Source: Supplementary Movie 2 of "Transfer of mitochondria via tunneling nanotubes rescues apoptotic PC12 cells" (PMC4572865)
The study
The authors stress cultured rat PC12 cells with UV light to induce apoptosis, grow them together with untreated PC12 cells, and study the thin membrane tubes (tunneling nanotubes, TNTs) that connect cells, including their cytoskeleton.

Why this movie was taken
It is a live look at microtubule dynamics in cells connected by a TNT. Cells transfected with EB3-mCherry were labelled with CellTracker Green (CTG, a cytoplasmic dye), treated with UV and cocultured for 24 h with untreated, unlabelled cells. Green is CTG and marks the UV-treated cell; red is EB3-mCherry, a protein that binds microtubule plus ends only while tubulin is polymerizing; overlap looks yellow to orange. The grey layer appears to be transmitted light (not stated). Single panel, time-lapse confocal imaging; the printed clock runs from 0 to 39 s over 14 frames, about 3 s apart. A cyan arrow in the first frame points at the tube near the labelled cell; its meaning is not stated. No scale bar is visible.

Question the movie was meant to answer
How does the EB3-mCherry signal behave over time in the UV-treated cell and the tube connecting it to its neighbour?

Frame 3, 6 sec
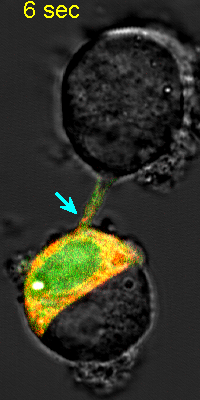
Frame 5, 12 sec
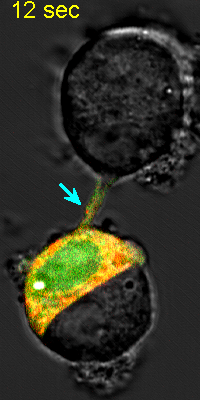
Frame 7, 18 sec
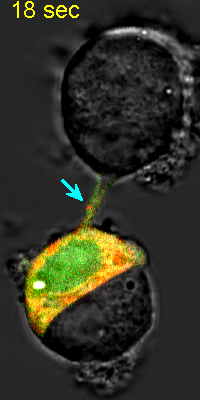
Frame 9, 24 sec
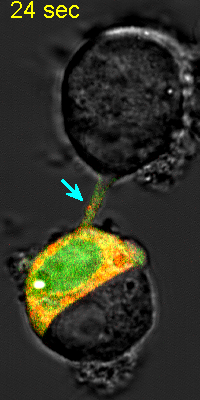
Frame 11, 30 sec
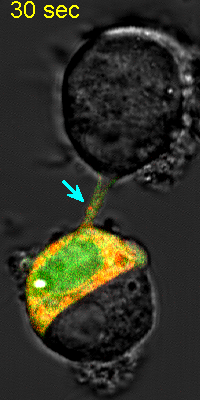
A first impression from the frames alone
EB3 site runs briefly toward the untreated cell, then dwells at one place while staying EB3-positive. Frames: an EB3-rich spot at the tube base moves along the bridge between about 6 and 15 s, then keeps nearly the same place until 33 s while the cells barely drift. Knowledge: EB3 binds the fresh cap of a growing plus end and normally leaves within seconds of a stall. An advance with a normal comet pace followed by a long bright dwell is therefore unusual. Inference: a plus end could be polymerizing against an obstacle with almost no net extension, curling or buckling within the tube, handing over to successive ends stopped at the same barrier, or leaving EB3 on a local bundle or damaged lattice site. EB3 on paused cargo would look similar. The outward advance favours plus-end-out growth from the stressed cell.

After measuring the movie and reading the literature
Red EB3 spot runs, then parks undimmed
In one movie, one spot of the microtubule-tip marker EB3 waited near the base of a tube between two cells, ran about 1.3 micrometres outward in about 6 seconds, then sat still for about 21 seconds without fading, which a growing tip that simply stops should not do and which a moving particle carrying the marker could do as well.

What decides this case cannot be tested here: the tube carries no tubulin, actin or vesicle label, and there is no bleaching, drug or second EB3 movie. All that follows concerns one spot in one tube in one movie (n = 1).

A cell stressed with UV sends a tube to a healthy neighbour, and the authors ask whether microtubules grow inside it. In this movie their evidence is one red EB3 spot. EB3 normally marks only the newest few seconds' worth of a growing microtubule end.

The spot is real: it is the strongest red peak in the tube in 13 of 14 frames, above shuffled noise. With frames registered to the labelled cell, its path has three parts, one more than first described. It sits near the tube base for about 6 s, runs outward about 1.3 um at 0.22 um/s between 9 and 15 s, then stays within 0.14 um for 21 s, in 8 of 8 frames (scale from the figure bar). In the last frame it is diffuse.

Brightness is the informative part. It is similar while waiting, running and parked, and does not fall during the dwell. Imposing the fading expected of a stopped end on the same frames makes the spot vanish within three frames. EB3 decoration lasts about 2-2.8 s in cells, and ends paused by a kinesin in vitro lose EB3. So a growing end that merely pauses does not explain the second half.

I lean, at about 50%, to a durable particle bearing EB3-mCherry that travels and stops as cargo does; organelles pause at actin meshes, and mCherry persists in lysosomes. Several measurements speak against this: the run has normal comet speed, goes only outward, the spot changes from elongated to round, and the green dye shows no vesicle-like exclusion. A plus end held at a barrier but still adding tubulin is the main rival, about 27%; purified microtubules do this with EB3 and CLASP, though more slowly, which should dim the cap. Bright successive arrivals are absent in the sampled frames, but faint or quick ones could be missed.

The paper reports the outward movement, speed and direction. Figure 3c ends at 18 s, one frame after the halt, so the long dwell is visible only in the movie. The speed matches the run phase alone. This makes this one track weaker proof of polymerization; it does not touch the other two EB3 movies, which are not supplied, or the tubulin staining of these tubes.

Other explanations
(1) Plus end held at an obstacle and still adding tubulin (buckling, curling, CLASP-like stabilisation): about 27%. For: comet-like speed, outward run, elongated to round shape, place on one tube edge; fixed-tip buckling is known in vitro. Against: growth slows during buckling, so the cap should dim, and it does not; no tubulin image, no bend seen. (2) EB3 held on a local bundle, damaged lattice or over-expressed on lattice: about 13%. For: diffuse red fills cell and tube; EB3 comets were noted on nearly stationary microtubules under nocodazole. Against: a moving spot must stop at a static site with the same brightness. (3) Handover between successive ends at one barrier: about 6%. Test run: an added spot at 60% of the brightness scores 47 in the approach zone; the real maximum over the 8 dwell frames is 32, so bright arrivals are absent in sampled frames. Arrivals at 40% brightness (36-37) or between 3 s frames could be missed. (4) Noise, drift or focus: about 4%. Against: above noise in 13 of 13 frames, registration. The loss in frame 14 may be focus or a real end.

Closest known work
Nearest opened paper: PMC6035287: in vitro microtubules with EB3 stall, slide or buckle at barriers, and with CLASP keep growing with the tip fixed. Same: an advancing end with EB3 that stays at one place. Different: purified, microtubules visible. Left as new: only the case, a single EB3 spot dwelling undimmed for 21 s inside a tunneling nanotube, cause open. PMC4572865 (source, opened): same spot, advance reported, dwell not. PMC5383399 (opened): plus ends paused by KIF21B lose EB3; opposite of this spot. PMC8606533 (opened): EB3 decoration time about 2-2.8 s in cells; EB comets on nearly stationary microtubules at higher nocodazole. PMC1971230 (opened): ends captured at the cell cortex with short growth and shrinkage; tubulin label, muscle cells. PMC6669925 (opened): lysosomes and peroxisomes pause at F-actin patches; same stop-run pattern as the cargo reading, neurons. PMC3931630 (opened): mCherry resists acid quenching and persists in lysosomes. PMC12661437 (opened): EB3 droplets in vitro are viscous. PMC1090566 (opened): an EB1 deletion mutant aggregates; not full-length EB1. PMC5955587 (opened): EB3 in PC12 growth cones. PMC7280784 (opened by keyword, no match): lattice repair by CLASP, abstract only. Searches on EB or microtubule dynamics in nanotubes gave no other such report by title and opening.

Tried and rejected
Drift or tube stretching as the cause of the run or stop: both phases survive registration. Noise: shuffled-pixel null. Green thickening at the spot: none (p = 0.59). Fading hidden by weak sensitivity: rejected for time constants up to about 40 s by the imposed-decay control; 80 s not resolved. Bright successive comets: not seen, control detects 60% brightness; faint or fast ones not excluded. Comparable particles in the cell body: uninformative, 13.5% of red pixels are clipped and texture is persistent. My first bleaching box missed the cell and was replaced by tube red away from the spot. Repeat in other movies: no EB3.

